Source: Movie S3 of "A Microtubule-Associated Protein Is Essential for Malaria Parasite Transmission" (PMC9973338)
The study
The authors investigate SPM3, a malaria parasite protein first picked up as a possible partner of PhIL1, a protein of the inner membrane complex beneath the parasite surface. They disrupt or delete its gene in the human parasite Plasmodium falciparum and the rodent parasite Plasmodium berghei, and examine several life cycle stages.

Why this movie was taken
It belongs to an assay of gliding, the substrate-dependent movement of sporozoites, the form passed from mosquito to mammal. It shows one P. berghei sporozoite with the SPM3 gene deleted (PbSPM3-KO), the second of two knockout examples; a separate movie shows a wild type. For this assay, sporozoites were isolated from mosquito salivary glands, put in RPMI medium with 3% bovine serum albumin, spun onto the bottom of a glass-bottom 96-well plate and filmed with a 25x water objective within 1 h of activation. Single greyscale panel; no fluorescent marker is described for this line. One frame every 3 s, 100 frames; the printed clock runs from 0 to 4 min 57 s. Scale bar 10 µm.

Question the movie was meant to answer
How does a sporozoite without SPM3 behave on a flat surface over about 5 min?

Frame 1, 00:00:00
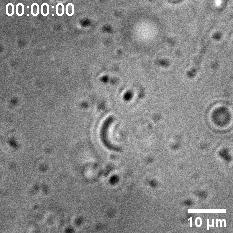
The cell is a *Plasmodium berghei* salivary gland sporozoite lacking SPM3, resting on glass as a single smooth crescent about 11-12 µm along its arc. In sporozoites generally, this shape is maintained by the pellicle: the plasma membrane, the flattened sacs of the inner membrane complex beneath it, a supporting protein network, and microtubules running back from the apical end. The gliding motor sits in the narrow space between the outer two layers. Myosin A, anchored to the inner membrane complex, drives short actin filaments rearward; these are coupled to TRAP-family adhesins that grip the substrate, so the cell advances without changing shape. Albumin helps activate this motility, and because the body is curved, wild-type sporozoites on flat glass typically circle at about 1-2 µm/s.

SPM3 was picked up as a possible partner of PhIL1, an inner membrane complex protein, so the assay asks whether a cell without it can still adhere, stay curved and glide.

At time zero the knockout has normal-looking curvature, and nearly its whole length is sharp in one plane, so it is lying flat and is probably attached along much of its body. One still cannot show whether it is moving or which end leads.

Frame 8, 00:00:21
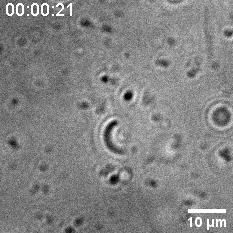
The knockout sporozoite is not gliding productively: over 21 s it shifts only about 1.4 µm relative to debris fixed on the glass, whereas the wild-type speeds cited earlier would carry it 20 µm or more. It has not circled back to its start either, because it stays near the same place and in nearly the same orientation throughout. The small displacement runs partly sideways, toward the concave side. A crescent driven by its motor should instead follow its own arc and turn as it goes.

The shift therefore looks more like slipping or passive drift than motor-driven travel. Nearby particles suspended in the medium also move, so fluid motion could nudge a loosely held cell, although weak or intermittent motor activity remains possible. The cell slides bodily and its arc briefly looks flatter early on, which suggests rocking, so my earlier inference of attachment along much of its body now looks too strong.

Its crescent shape persists, so a gross loss of curvature does not explain the poor movement so far.

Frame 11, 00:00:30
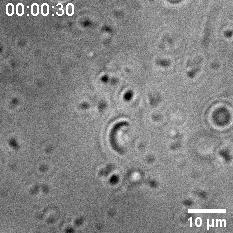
The knockout sporozoite is now swinging about one end rather than gliding. Its upper end advances about 3 µm in 9 s, the middle of the body sweeps about 1.5 µm toward the concave side, and the lower end hardly moves, so the cell turns roughly 25° clockwise. In a gliding sporozoite the whole body would follow the leading end along the same arc.

The near-stationary lower end suggests a tether there, with the rest only loosely held. This supports rocking on partial attachment, while the nearly constant orientation noted earlier no longer holds. In other sporozoite assays, cells attached by one end also wave actively, so some motor activity is possible. But suspended particles nearby drift in much the same direction as the upper end, so flow could account for the swing.

The lower end also fades and the span between the tips shortens slightly, probably because the body is tilting out of focus. That leaves the attachment site uncertain, and which end is apical is still unknown.

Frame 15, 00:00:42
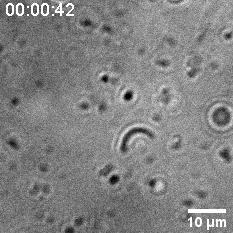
The knockout sporozoite keeps pivoting about its lower end, still without travelling. That end stays within about 0.5 µm while the free end swings about 7 µm toward the concave side, turning the cell roughly 50-55° clockwise. Gliding along its own arc would have drawn the lower end forward too. The lower end is now sharp again and still in place, which strengthens the case for a tether there.

The swing is jerky: the free end jumps about 5 µm in the first 3 s, stalls with a slight recoil for about 6 s, then moves another 2-3 µm. A nearby suspended particle drifts in a similar direction, but stops during that last jump, so uniform flow now explains the motion less well than I suggested. Intermittent motor force, or weak contacts along the free body catching and releasing, would fit; local flow and Brownian motion remain possible. The crescent keeps its curvature as it turns, consistent with a mechanically intact pellicle.

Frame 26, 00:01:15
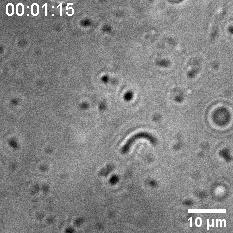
The knockout sporozoite remains held at its lower end and rocks, with no progress across the glass. Over 33 s that end stays within about 0.6 µm, while the free end recoils by roughly 10°, returns, swings back again around 01:03, and then advances to a net clockwise turn of only about 10°. The fast turning of the previous interval has therefore given way to a slower rocking motion. A suspended particle drifts about 16 µm in one direction throughout, even during the recoils, so steady flow alone explains the rocking poorly. Weak or uncoordinated motor force against a persistent tether would fit, as would Brownian motion of a loosely held body.

My earlier statement that curvature is kept needs qualifying: from 01:00 to 01:06 the part next to the tether straightens and appears to bend slightly the other way, while the held tip turns dense as if tilted toward upright. The arc is still somewhat flatter at 01:15. A flat rigid crescent could not gain a reverse bend by tilting, but sporozoites are chiral as well as curved (PMC12884444), so a slightly twisted rigid body could look this way when part of it is raised. Flexing therefore remains possible but is not shown, and none of this can be attributed to losing SPM3 from one cell.

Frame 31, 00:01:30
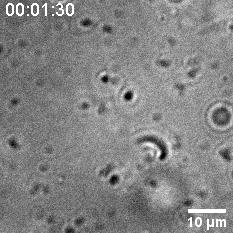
The knockout sporozoite loses its hold at the lower end and shifts forward for the first time. Until 01:24 that end stays put while the free end rises slightly, and the part beside the tether straightens and seems to reverse its bend again. By 01:27 the free end has swung about 4 µm toward the concave side, while the held end has blurred, probably lifting. By 01:30 the held end has been drawn about 4 µm along the arc, turning the cell roughly 65° clockwise in 6 s and restoring its curve.

The rear roughly following the body's old course resembles a short gliding step, so productive motor force is now more plausible, with the formerly free end perhaps leading. However, a large out-of-focus object drifts past as the rear moves, in a similar direction, so flow may have carried the released end. The front moves differently, so uniform flow alone fits poorly. The front is now the sharper end, suggesting that contact has shifted there. The tether I called persistent was therefore reversible.

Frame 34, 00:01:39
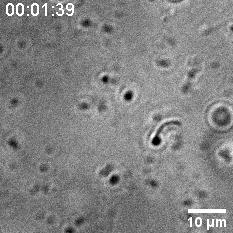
The knockout sporozoite peels off the glass, tips almost upright and comes down on another side, so the forward shift does not develop into gliding. By 01:33 most of the crescent has collapsed into a dense spot near the former front end, as expected when a thin body is viewed end-on. At 01:36 it is almost all spot. By 01:39 an arc reappears on the other side of the spot, which has moved about 4-5 µm in total.

If the spot marks the same end throughout, the curve has mirrored, meaning that the crescent has flipped over. This fits a cell holding on by one small, slipping contact near that end, although the spot need not be the contact. The remaining spot suggests that this end is still steeply tilted.

The large suspended object drifts the way the free body falls, so flow could have toppled it; active flexing remains possible. The preceding shift can still have been a short gliding step, because the rear had moved along the body's own former course. What failed next was contact behind the front: the front end stayed near the glass while the rest lifted away.

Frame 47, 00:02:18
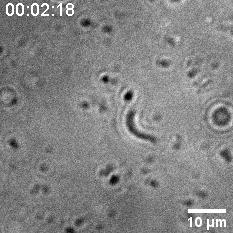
The knockout sporozoite does not float away after flipping; it stays held by the end that formed the dense spot and wheels around it, so rearing up served to switch the tether to the other end. That end stays within about 1 µm, while the free end turns clockwise by about 270° net in 39 s. The first half is jerky: it recoils around 01:51, jumps nearly 50° between 01:54 and 01:57, and recoils slightly at 02:00. From then on it turns at roughly 9° per second, always toward its concave side.

Steady flow would pin a tethered body downstream like a weathervane, and Brownian motion should reverse often. The sustained one-way rotation of the last 18 s therefore favours motor force, and the free tip's roughly 1.3 µm/s is close to typical gliding speed. Probably the motor is working while one adhesion fails to release, so force becomes pivoting instead of travel. Wild-type sporozoites can also wave their bodies around one attached end (PMC8557484), so losing SPM3 need not be the cause.

The spot is gone by 02:18 and the whole crescent is in focus, so it probably lies flat again.

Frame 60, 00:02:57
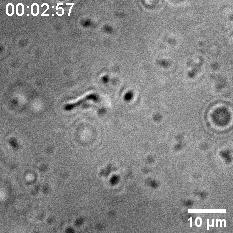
The knockout sporozoite now alternates brief steps along its arc with end-over-end flips. From 02:18 to 02:24 it slides about 2 µm along its own outline with the wheeling end in front, at about 0.4 µm/s. It then rears up on that front end, is nearly upright by 02:30-02:33, and falls to the other side, lying flat again by about 02:42 with its curve mirrored.

A larger glide-like step follows. The front swings 4-5 µm clockwise by 02:45 while the rear stays put; by 02:48 the front has gone 2-3 µm further and the rear has jumped 4-5 µm along the body's former course. In other work, sporozoites break adhesions at the rear to move forward (PMC12884444), and a similar release probably happens here. At 02:51 the body again rears up near its leading end, and by 02:57 it has come down beyond it. Flips and steps together carry it about 16 µm from its wheeling position, with perhaps a third of that coming from the larger step.

A suspended particle drifts about 10 µm the other way from 02:45 to 02:57, so simple downstream tumbling fits poorly. If the ends are tracked correctly, the end leading at 02:48 is not the one that led at 02:24, so both ends can grip, lead and release. The cell can advance, but contact behind the front does not last.

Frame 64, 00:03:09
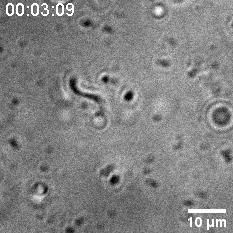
The knockout sporozoite has stopped going end over end and is pivoting on one contact again. The body near the contact stays within about 0.5 µm, while the far end swings about 7-8 µm clockwise and turns the cell roughly 50°. The swing is jerky: 2 µm, near stall, 4-5 µm, then a little over 1 µm at most.

From 03:00 the sharp body makes a shallow S, with the part near the contact curving opposite to the free part and fading out of focus. A planar rigid crescent would not look like that, but the cell could be flexing or it could be a slightly twisted, chiral body seen with its held end out of plane. The faint stretch beyond the contact runs over a particle that has been stuck to the glass since the start, so only the sharp part should be counted as cell.

Several suspended particles drift toward the contact end, so the free body points upstream and is not simply trailing. One nearby particle, however, jumps with the fastest swing, so local flow may contribute. Motor force against a single small contact remains plausible; the recent stepping and flipping was not sustained.

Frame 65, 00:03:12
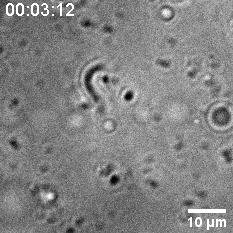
The knockout sporozoite makes its fastest swing yet about the same contact, again without travelling. The lower end of its sharp body stays within about 0.5-1 µm, while the free end sweeps about 8 µm clockwise in 3 s, turning the cell roughly 55° toward its concave side.

Suspended particles move only about 2-3.5 µm in this step. They share the sideways part of the swing but drift slightly the opposite way along its other axis, so flow may help but does not readily explain the whole movement. Motor force, perhaps with bent pellicle springing back, would fit such a burst.

The body is a smooth crescent again, about 11-12 µm along its sharp arc, so the S shape was transient, which fits either tilt or a passing bend. The faint blurred spot beyond its held end is debris that lay there long before the cell arrived, not part of the cell. Rapid pivoting argues against paralysis, but here the force turns the cell around a contact instead of carrying it along its arc.

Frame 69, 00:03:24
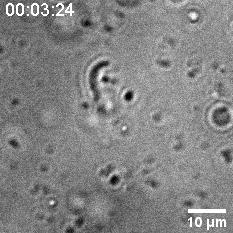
The knockout sporozoite has almost stopped, still held at the same end and making no progress across the glass, so the 55° burst just before was not the start of sustained motion. Over 12 s the lower end of its sharp body stays within about 0.5 µm, while the free end shifts about 1.5-2 µm and the cell turns only about 10° clockwise. Nearly all of that comes in one step between 03:15 and 03:18, followed by a stall.

That step coincides with a roughly 4-5 µm jump of a suspended particle near the contact, in partly the same direction, so a nudge from flow explains it as well as motor force does. The cell nevertheless holds its place as particles drift past, showing that its small adhesion is firm for now.

The part near the contact straightens slightly, which could be bending or tilt. Because the blurred spot beyond it is old stuck debris, the held tip is the end of the sharp body itself. Force here, if motor-driven, is intermittent; the cause of the stall is unresolved.

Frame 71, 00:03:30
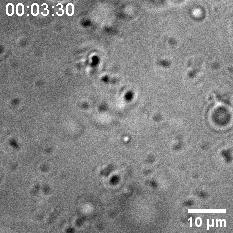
The knockout sporozoite ends its stall by letting go at the lower end and rearing up near its other end, repeating the stand-up that preceded its earlier flips. By 03:27 the lower half has faded from focus and the body is foreshortened toward a dense spot at the formerly free end. By 03:30 it is almost all spot, with only faint, defocused traces to one side, as expected of a thin cell seen nearly end-on.

The spot shifts about 2-3 µm in the last 3 s, against the general drift of nearby suspended particles, so simple carriage by flow fits poorly. Motor force or bending against a small new contact is plausible, although the spot may partly mark a different section of a tilting body, and a contact there is inferred.

The firm adhesion was therefore short-lived again, and the cell leaves nothing visible behind: only the older stuck debris remains where it had been held.

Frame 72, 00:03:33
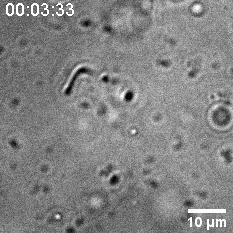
The knockout sporozoite drops back onto the glass within 3 s, so rearing up was neither detachment nor a start to gliding. The dense end-on spot opens into a hooked crescent, sharp along most of its length and lying on the side where the faint traces were. The other end still fades out of focus, so that end is probably tilted.

The body falls against the drift of nearby suspended particles, which move about 3 µm the other way. Simple carriage by flow therefore fits poorly, while motor force, elastic recoil or settling around a small adhesion remain possible. The bend is concentrated near the faded end, but a tilted rigid crescent could project that way, so this does not show flexing.

No sharp part remains where the spot was; the nearest lies about 3 µm away. My inferred contact under the spot is therefore less secure: it either slipped or the spot marked a raised section. Regaining the surface shows attachment can recover, not that it supports gliding.

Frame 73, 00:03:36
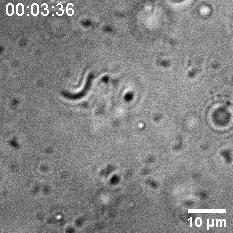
The knockout sporozoite appears to have rolled over between its two ends, still without gliding. Each end stays within about 1-1.5 µm of its earlier position, while the middle of the body crosses to the other side of the line joining them, about 5-6 µm away, so the convex side now faces the opposite way. A pivot about one tether would carry the other end much further. A very fast half-turn with the ends exchanged cannot be excluded at 3 s spacing, nor can a reversal of bending.

Suspended particles near the cell move about 2-2.5 µm, sharing only the sideways part of the roll, so flow alone fits poorly. Motor force or elastic recoil acting on small contacts is plausible.

The faded end is visible again and the arc measures about 11 µm, which supports tilt as the cause of the hooked shape. In other work, wild-type sporozoites circle mostly in one direction, suggesting a preferred side against the glass; here the cell does not seem to keep one side down.

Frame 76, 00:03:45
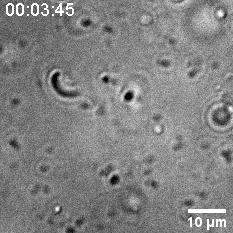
The knockout sporozoite makes another short advance that looks like gliding, and the smoothest so far. Its left end leads about 5-6 µm around the curve, and the rear later follows into glass the body had just occupied. Both ends turn clockwise roughly 70-80° around a nearly fixed arc centre, which a pivot on one tethered end cannot give. The body moves against the drift of most nearby suspended particles, so motor force fits much better than flow.

The movement looks stick-slip. By 03:39 the front advances about 2.5 µm while the rear stays put and the arc opens slightly; in the last 3 s the rear jumps about 5 µm, though its faint tip makes that figure uncertain. In other work, sporozoites rupture bonds at the rear in order to move forward (PMC12884444), and a similar release probably happens here.

Gliding sporozoites lead with the apical end, but which end leads here is uncertain, because the ends must be followed through several flips and at least two different ends seem to have led earlier steps. As before, the advance is only about half a body length, at roughly 0.6 µm/s.

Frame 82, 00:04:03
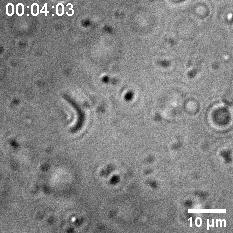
The knockout sporozoite does not continue its short glide: it rears up near its leading end, comes down elsewhere and then rolls over. By 03:51 most of the body has collapsed into a dense spot, and at 03:54 it lies as a hooked crescent about 5-6 µm from its earlier place, roughly away from where the leading end was heading. From then on the upper end stays within about 1.5 µm, marking a probable new contact.

Between 03:57 and 04:00 both ends stay nearly in place while the middle crosses about 4 µm to the other side and the curve mirrors, repeating the earlier roll. The lower end then swings about 3 µm, and the arc lengthens to about 12 µm as the body flattens down.

Suspended particles share the rightward part of the displacement, but many move more slowly than the roll and drift differently along the other axis, so flow may contribute without readily explaining it. Motor force on small, short-lived contacts remains plausible. The glide shows the cell can advance, but contact along the whole body probably does not last.

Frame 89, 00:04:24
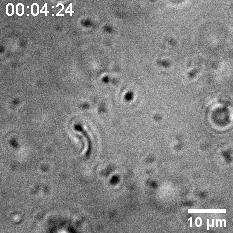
The knockout sporozoite makes another brief glide-like step, then loses grip from the rear and returns to pivoting. By 04:06 its lower end has led about 3 µm around the curve while the upper end followed, already fading from focus. The front moved against the rightward drift of suspended particles, which favours motor force.

The rear then lifts: at 04:09 the front is a dense spot, and by 04:12 the body is almost end-on. It next comes down on the spot's other side with its curve mirrored, so it has probably flipped again. That fall follows the drift, so flow may have helped topple it.

From 04:18 to 04:24 the spotted end stays within about 1-1.5 µm as the free end sweeps about 50° clockwise, partly against the drift. The sweep is uneven, roughly 35° and then 12°, unlike the steadier wheeling before 02:18, so motor-driven pivoting is plausible but less well supported here.

Here a stuck rear is not the limit; sustaining contact behind the front probably is.

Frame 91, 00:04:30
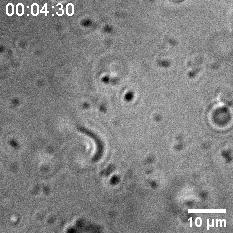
The knockout sporozoite stops pivoting clockwise and settles flat on the glass, still held at its upper end and not gliding. By 04:27 the free end has swung back about 3 µm, turning the cell roughly 20-25° toward its convex side. By 04:30 it has turned about 15° clockwise again, while the upper end stays within about 0.5 µm throughout. The first swing shares the rightward drift of large suspended objects, so flow pushing a loosely held body explains it at least as well as motor force does.

In the last 3 s the dense spot disappears and the visible arc lengthens from about 9 to 12-13 µm. The held end had therefore probably been tilted, and the body has now come down beside the glass along nearly its full length. Lying flat does not prove that adhesions have formed along it.

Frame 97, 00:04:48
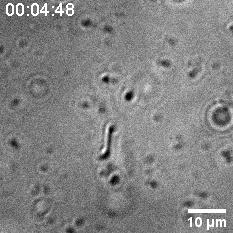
The knockout sporozoite makes another brief glide-like step, then again loses contact from the rear. By 04:36 the lower end has led about 4 µm clockwise around the curve (roughly 0.7 µm/s), while the upper end follows, already fading from focus. The flat posture at 04:30 therefore did not secure lasting adhesion along the body.

By 04:39 the cell has tipped up around a dense spot near its front, where it stays until 04:42. The spot then shifts about 4 µm, partly with the drift of suspended material, so the contact probably slipped or was replaced. By 04:48 the body has dropped against the glass, extending opposite to most of that drift; motor force or elastic recoil fits better than flow.

It now looks nearly straight with a hooked lower end and only about 9 µm long, probably a crescent seen partly edge-on, though bending is possible. The order is now familiar: every glide-like step so far, from 01:24-01:30 onward, has been followed almost at once by standing up near the leading end and falling over. That strengthens the idea that contact behind the front fails, without showing that losing SPM3 causes it.

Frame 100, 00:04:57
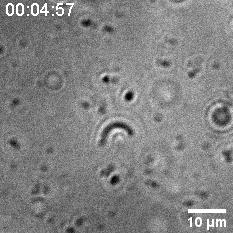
The knockout sporozoite rolls flat and then makes one more brief glide-like step. By 04:51 its two ends have barely moved, but the middle has swung about 2.5-3 µm outward and the curve now faces the other way. The visible arc recovers to about 12 µm, supporting the earlier reading of a tilted crescent at 04:48.

The leading end then advances about 4 µm clockwise around the curve in 6 s (roughly 0.7 µm/s). The rear hardly moves until 04:54, then shifts about 3 µm along the body's former course. This again resembles stick-slip gliding, probably as rear contacts release. Suspended particles mostly drift rightward, as the front partly does, but the turning and the rear's path favour motor force.

If the ends are followed correctly through the last stand-up, the end leading now was the rear of the previous step, so travel stays clockwise although the cell has turned over. Either both ends can lead, or the ends were exchanged between frames.

The rear stays visible this time, so failing rear contact is not inevitable. The movie ends mid-step, so its duration is unknown. This cell can adhere, pivot and advance briefly, but never sustains circling; one knockout cell cannot show that losing SPM3 is the cause.

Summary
A sporozoite glides when myosin A, anchored in the inner membrane complex, pulls on actin coupled to surface adhesins. Steady travel needs contacts that form at the front, carry force and release at the rear. This SPM3-knockout cell kept a crescent about 11-12 µm long but used small, short-lived contacts. Until 01:24 it rocked and pivoted around one end. From about 01:24 it fell into a repeated sequence: a brief clockwise advance along its arc, standing almost upright near the leading end, falling over with the curve mirrored, then often pivoting. Glide-like steps came at 01:24-01:30, 02:18-02:24 (slow, about 2 µm), 02:42-02:48, 03:36-03:45 (5-6 µm, about 0.6 µm/s), 04:03-04:06, 04:30-04:36 and 04:51-04:57. The first six were each followed within about 6 s by standing up; the movie ends during the seventh. Between them the cell wheeled about 270° clockwise by 02:18, and from 02:57 to 03:24 it pivoted, with a burst of about 55° in 3 s at 03:12, then stalled before standing up again. It strayed up to about 19 µm but finished only about 2 µm from where it began.

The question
The movie answers for this cell. On flat glass it spends most of five minutes pivoting, rocking, flipping and stalling; glide-like steps occupy only about 40 s, and it never completes a circle by gliding. The companion wild-type sporozoite behaves quite differently: it stays flat and circles counter-clockwise about eight and a half times at about 1 µm/s. The clearest frames are 00:30-01:24 (pivoting), 02:00-02:18 (wheeling), 02:39-02:57 (step, stand-up and flip) and 03:36-03:51 (the smoothest step, then stand-up). Wheeling, and steps made against particle drift, suggest that the cell still generates force and adheres without SPM3. Its weakness appears to lie in keeping contact behind the front, though adhesions cannot be seen and flow may contribute. The other knockout example also advances briefly clockwise and stands up near its leading end, so this is not peculiar to one cell. Two knockout cells and one wild type still cannot show how typical it is, or that SPM3 loss alone is responsible.

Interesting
1. Contact repeatedly fails behind the front: each of the first six steps ended with the rear lifting. Adhesions may be too few or poorly distributed, perhaps because the pellicle is altered. This differs from mutants that cannot shed the adhesin TRAP, which stick at the posterior end (PMC3406075). High confidence in the lifting, low in the cause. Reflection interference contrast or traction imaging of wild-type, knockout and complemented cells would test this.

2. All seven steps and the long wheeling were clockwise in this view, opposite to the companion wild type; in other work wild-type sporozoites were mostly counter-clockwise (75%, against 9% clockwise; PMC3402405). Yet the curve mirrored after each stand-up, so if the ends are followed correctly the leading end alternated, and drive could run toward either end. Alternatively one end always leads and the ends were exchanged unseen between frames. Moderate confidence in the direction, low in the alternation. An apical marker with fast three-dimensional imaging of many cells would decide.

3. Curvature persists, but transient straightening and apparent reverse bends (01:00-01:24, 03:00-03:09) hint that the body flexes. The pellicle or its microtubules may be unusually compliant, but a chiral, rigid crescent tilted out of plane could look similar. Low confidence. Three-dimensional imaging, optical-trap bending and electron tomography, compared with wild type, would test it.

